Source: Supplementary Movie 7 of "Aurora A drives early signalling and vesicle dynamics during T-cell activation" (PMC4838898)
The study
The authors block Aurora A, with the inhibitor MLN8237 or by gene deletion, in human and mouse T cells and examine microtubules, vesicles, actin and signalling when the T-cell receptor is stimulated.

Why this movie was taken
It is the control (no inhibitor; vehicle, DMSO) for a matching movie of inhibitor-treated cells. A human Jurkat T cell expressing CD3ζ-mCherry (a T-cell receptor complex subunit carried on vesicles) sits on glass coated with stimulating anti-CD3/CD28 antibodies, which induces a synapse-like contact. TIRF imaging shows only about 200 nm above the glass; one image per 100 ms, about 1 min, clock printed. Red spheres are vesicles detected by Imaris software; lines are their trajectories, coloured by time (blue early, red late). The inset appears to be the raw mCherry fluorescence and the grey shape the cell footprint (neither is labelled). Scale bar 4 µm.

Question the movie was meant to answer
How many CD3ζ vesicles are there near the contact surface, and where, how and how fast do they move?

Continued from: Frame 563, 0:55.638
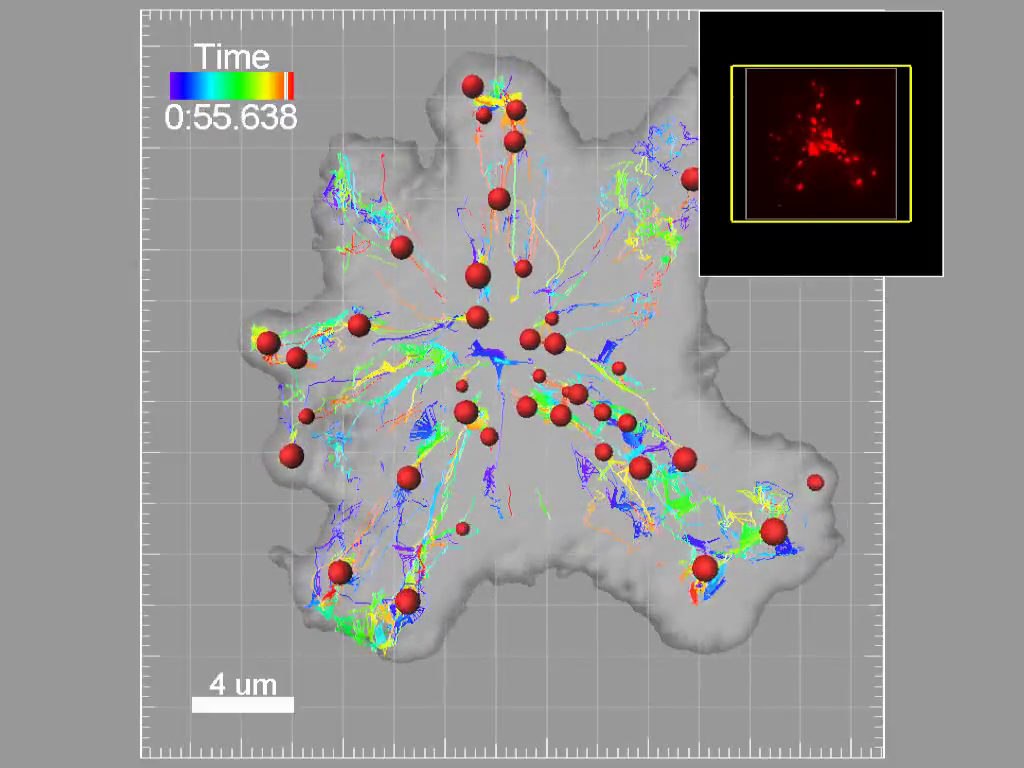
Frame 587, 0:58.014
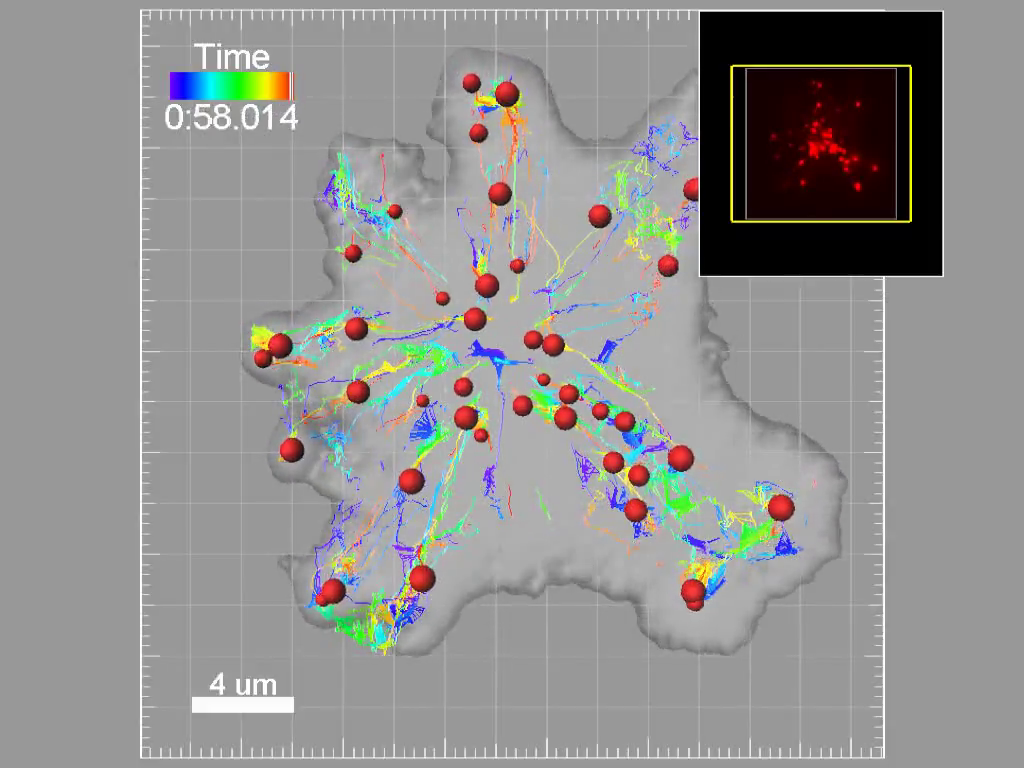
The cell is drawing CD3ζ vesicles inward from its left-hand and smallest lobes. In the smallest lobe, one rests until about 0:56, then travels about 2.6 µm centreward, peaking near 2 µm/s; its detected spot shrinks, probably as it lifts from the glass. Left of the centre, another covers about 2 µm in 0.8 s after 0:56.8, then slows. Its spot enlarges, so inward transport need not carry cargo away from the membrane, although a second vesicle appearing nearby makes its identity less certain. Both runs fit dynein.

In the top lobe, an isolated vesicle drifts about 0.7 µm inward by 0:56.4, pauses, then returns about as far after 0:57.2, fitting a switch in motor balance. Farther out, a vesicle moves nearly 2 µm outward from 0:56.4 and its spot merges with its neighbour's, so crowding again mimics fusion.

New vesicles become detectable beside the inset and in the smallest lobe, bringing detections to about 41. Near the minute's end, the pool is close to its starting size despite continual exchange.

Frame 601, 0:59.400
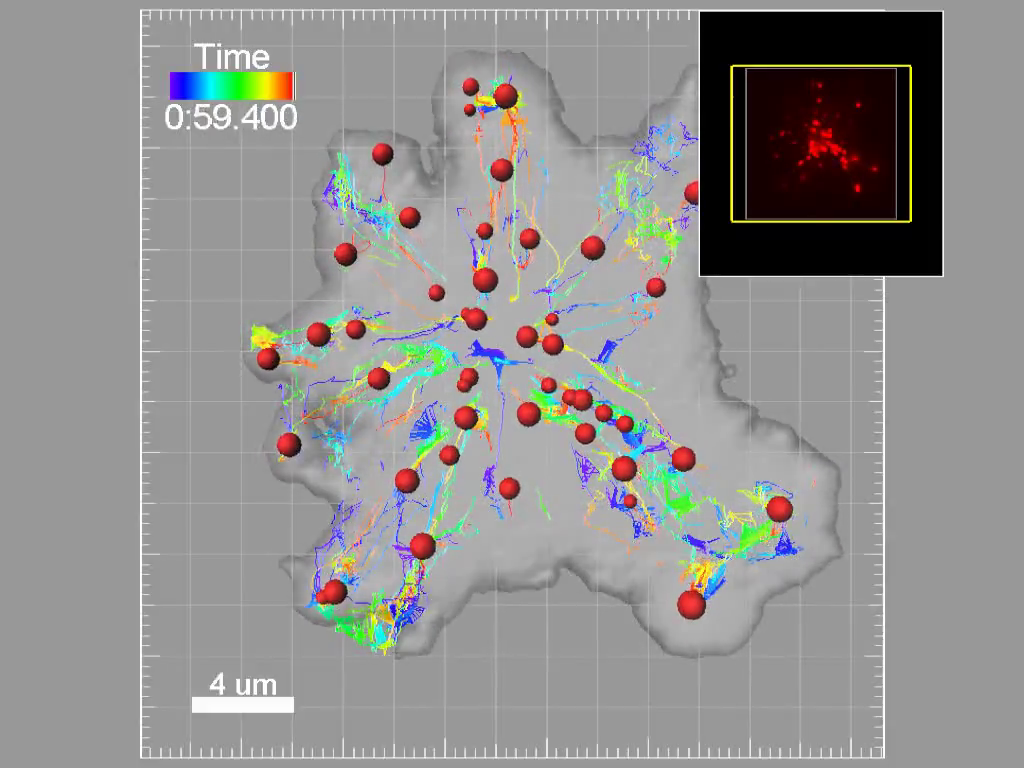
The cell ends the minute still running opposed CD3ζ traffic. In the smallest lobe, a recently arrived vesicle runs about 2.3 µm toward the tip by 0:58.6, its last 1.6 µm in 0.4 s, then halts. This burst, near 4 µm/s, is among the fastest here and probably kinesin-driven. Its spot enlarges, suggesting approach to the glass, and the outline there fills out, again perhaps following signal.

In the left-hand arm, one vesicle leaves the tip at nearly 2 µm/s, then stops near a neighbour by 0:59, fitting dynein. Above the centre, another rests until about 0:59, then moves 1 µm outward, while one toward the inset moves a similar distance inward.

Detections reach the mid-forties, partly as spots resolve, but one becomes detectable well below the centre. The control therefore keeps about forty vesicles near the contact, alternating rests with fast two-way runs, without demonstrated fusion or sustained recruitment. Aurora A's contribution requires the inhibited cell.

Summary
The Jurkat T cell keeps a mobile pool of CD3ζ vesicles beneath its stimulated contact and moves them along a radial array, probably microtubules converging on a centrosome near the glass, though neither is labelled. Vesicles rest, run for a few micrometres and stop again. Outward runs are probably kinesin-driven, as in the lower lobe at 0:29–0:30 and the top lobe at 0:50–0:52; fast inward runs fit dynein, as in the top lobe at 0:33–0:35 and beside the inset at 0:41–0:43. Both directions coexist, and vesicles pass each other in the top lobe and at the smallest lobe's base near 0:53. Some cargo reverses, as at 0:04–0:07 and 0:25–0:27. Vesicles become detectable and disappear throughout, suggesting exchange with deeper cytoplasm. Detections peak near fifty at 0:03, fall to about 32 by 0:34, recover to forty by 0:41 and end in the mid-forties. Crowding repeatedly mimics merging; neither membrane fusion nor sustained recruitment is demonstrated.

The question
The control cell holds about forty detectable vesicles near the contact (range roughly 30–50). They lie around the centre, along the spokes and in the lobe tips, as 0:00, 0:31 and 0:59 show. They move radially in both directions: among vesicles followed for a full second, about four-fifths move less than 0.5 µm and only about 5% more than 1 µm, divided about equally between inward and outward. Bursts usually reach 1–3 µm/s and occasionally nearly 4 µm/s (0:58). Intervals ending at 0:18, 0:43.9 and 0:55.6 show this best. The movie answers location and mode of movement clearly, but number and speed only partly: the inset hides one lobe, overlapping spots are miscounted, and the fastest vesicles are the easiest to lose. In the matching inhibited cell the same measurements give about 20–26 detections and under 0.5% of steps above 1 µm in a second, so long runs are nearly absent there; that is one cell per condition, and its spread differs.

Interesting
1. The convergence point is occupied only early. It is clear at 0:00, usually holds one to three vesicles from about 0:01 to 0:19, none from about 0:21 to 0:30, and about one or none afterwards, while others ring it. Vesicles in the inhibited cell also ring an empty centre, so the void probably does not need fast transport. The centrosome may exclude cargo, or the membrane may lift there. The early clearing is fairly certain, its cause is not. Test with labelled centrosome and membrane, varying TIRF depth.

2. The smallest lobe empties twice while it persists, at about 0:29–0:34 and 0:45–0:52 apart from brief detections, and refills to three or four vesicles at 0:37 and three at 0:59. Supply may follow microtubule growth into each lobe, membrane contact, or chance. The pattern is clear, but in one cell. Test with EB3 imaging alongside CD3ζ.

3. Cargo reverses, and neighbours move independently: one vesicle runs out and back in the left-hand arm at 0:04–0:07, another at 0:25–0:27, and a third stalls, then restarts outward at 0:53. Opposing motors may share each vesicle. In other activated T cells, synaptic vesicles also change speed and direction along their paths [PMC5964120]. I am moderately sure, given possible identity swaps. Test with sparse photoactivated CD3ζ and acute dynein or kinesin-1 inhibition.

